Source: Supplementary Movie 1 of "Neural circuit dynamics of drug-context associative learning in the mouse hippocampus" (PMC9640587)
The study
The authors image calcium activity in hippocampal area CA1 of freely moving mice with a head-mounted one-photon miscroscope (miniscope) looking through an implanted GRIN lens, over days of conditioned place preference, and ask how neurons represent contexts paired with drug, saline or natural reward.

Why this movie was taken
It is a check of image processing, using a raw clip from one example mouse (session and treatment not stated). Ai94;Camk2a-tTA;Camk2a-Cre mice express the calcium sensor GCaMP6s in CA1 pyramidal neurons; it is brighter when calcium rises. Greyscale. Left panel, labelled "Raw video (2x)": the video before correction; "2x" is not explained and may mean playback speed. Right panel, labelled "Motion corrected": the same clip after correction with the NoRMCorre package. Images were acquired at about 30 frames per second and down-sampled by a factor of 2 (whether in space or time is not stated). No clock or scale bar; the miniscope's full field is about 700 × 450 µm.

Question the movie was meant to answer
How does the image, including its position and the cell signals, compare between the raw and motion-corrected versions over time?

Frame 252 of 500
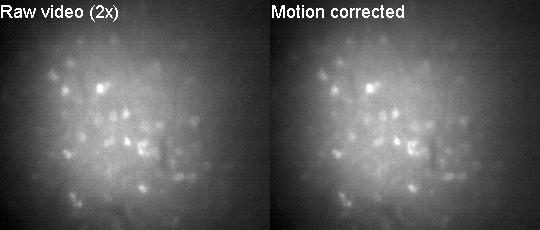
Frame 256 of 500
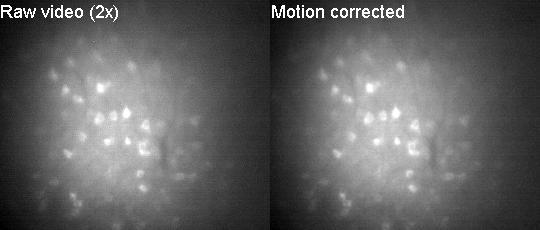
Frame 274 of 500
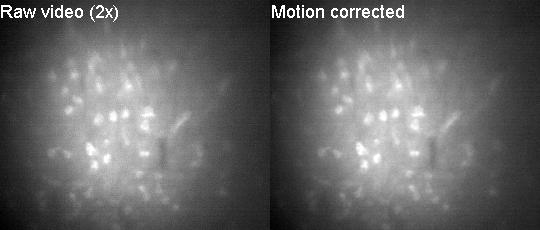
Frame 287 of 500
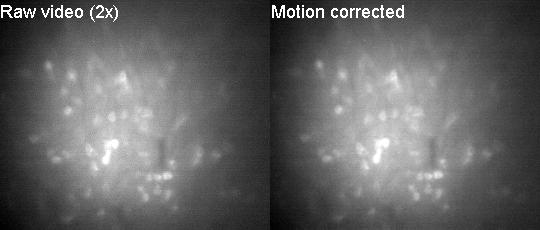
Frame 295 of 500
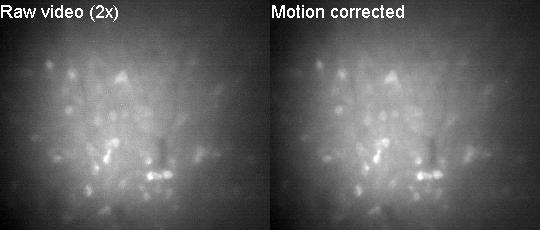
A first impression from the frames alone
Much of the widest burst's ensemble comes back after a gap filled by different cells. Seen in frames: apart from order, about eight or more sites bright at 252-274 are bright again at 442-485. They include all three row cells, three somata on the side opposite the vessel, the lower-vessel soma and the bar-shaped vessel-side site. In between, the upper-central pair, the vessel-tip row and the slender upper cells dominate. Known from other work: CA1 ensembles recur when an animal returns to the same place or state. Inference: this may be a repeated network state rather than a random draw of active cells. The summary lists single repeated sites only.

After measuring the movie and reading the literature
A hippocampal cell group returns, roughly in order
In one short recording from a freely moving mouse, 18 of the 63 cell sites that lit up in a mid-movie burst lit up again near the end, about twice as many as chance, in roughly the same order, as a second visit to a similar place would produce.

The test that would decide why these cells return, comparison with the animal's position, cannot be run: the movie carries no position. What can be tested is whether the return is real.

Pyramidal cells in hippocampal area CA1 tend to fire at particular places, so a mouse crossing the same ground twice should light up many of the same cells. I followed 248 sites. Of 63 with a calcium onset in the mid-movie burst (frames 240-276), 18 had another near the end (436-487). About nine are expected with event rates matched, and none of 5,000 permutations reached 18. The excess holds at three thresholds and in the uncorrected panel. Onset searches of the whole file find the same pair of periods (p about 0.001). Searches on slow brightness are weaker and inconsistent (p 0.02 to 0.94), probably because calcium signals linger.

The reader set order aside, but coarse order is kept: rho 0.68 for the 18 sites, 0.64 after thinning neighbours, and p 0.007 in a whole-file order search. It is only coarse. Within the early return, the late return, or the dense burst, order is not significant.

The claim that different cells fill the gap needs narrowing. The overall pattern changes, but 11 of the 18 returning sites also fire in the gap, including the three row cells, which are bright there. And 45 of the 63 burst sites do not return, so 'much of the ensemble' overstates it: about three in ten.

Artefacts do not account for the match. Residual motion is about 0.16 pixel, sharpness is similar in both periods and part of the gap, and the match appears in each half of the field. It survives dropping the ten strongest contributors, though not the top twenty. A weak similarity in quiet pixels (0.13) leaves room for a small haze or focus contribution.

One of four session clips in Movie 3 shows a similar ordered return; three do not.

The likeliest cause, about 75% and inferred, is a second visit to the same or an equivalent place. The matching spot in the other room remains open, since the paper shows fields and some cell groups matching across rooms. A non-spatial state is possible.

The source paper already groups cells by synchronised activity, plots their repeated joint firing and maps each group to a place (Fig. 5, Supp. Fig. 6). Population similarity alone has recovered track geometry elsewhere (PMC8775446). The return is real but ordinary.

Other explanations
1. Matching place in the OTHER room (sub-case, about a quarter to a third of the 75%). FOR: between-room rate-map medians 0.43-0.46; some clusters peak at matching spots in both rooms. AGAINST: many example cluster maps are dominated by one room. Not separable here.
2. Non-spatial state: speed, heading, or rest reactivation (about 13%). FOR: onsets in the burst bunch at 250-258; many cells in the paper mix position with heading or speed. AGAINST: speed-only or heading-only cells are rare in the paper; the return is stretched, not compressed. Not tested without behaviour.
3. Shared focal depth or motion (about 3%). FOR: quiet pixels keep weak similarity, 0.13 against 0.004 with the gap. AGAINST: sharpness 0.310 and 0.301 against 0.305 in part of the gap; residual motion 0.16 px; same result in the raw panel; onsets staggered.
4. A few very active cells (about 3%). FOR: signal gone after the top 20-30 are removed. AGAINST: survives dropping the top 10 and using only sparse cells.
5. Chance (about 6%). FOR: slow-level searches up to p 0.94. AGAINST: onset overlap and order searches p 0.001-0.007.

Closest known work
Nearest: PMC9640587 (source, opened): recurring synchronised cell groups tied to location in the same preparation; whole sessions, no within-clip order.
PMC8775446 (opened, passages): similarity graph of CA1 miniscope population vectors recovers track geometry without being given position. Same principle; a circular track, with position to check against.
PMC4400414 (opened, passages): CA1 place fields repeat across matching compartments in rats; bears on the other-room rival; electrodes, four identical compartments.
PMC9314334 (opened, passages): CA1 population position coding in freely moving mice; about noise correlations.
PMC9065029 (search listing only): context representation preserved over weeks.
LEFT AS NEW: nothing in principle; only the description of one coarse-ordered return in this clip.

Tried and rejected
Slow-brightness window searches: p 0.022 to 0.94 depending on window and null; unstable because signals decay slowly (median 23 frames to 1/e); kept as evidence against. Fine cell-by-cell order: not significant in any subgroup, so withdrawn. Cross-session recurrence of this ensemble: at most 0.14, no claim. Pixel fold-enrichment: not specific. Focus, drift, repeated frames and dominant cells: not sufficient. Double-counted neighbours: thinning to 16 sites keeps the order. A literature search for inferring behaviour from neural activity alone did not return the title sought.

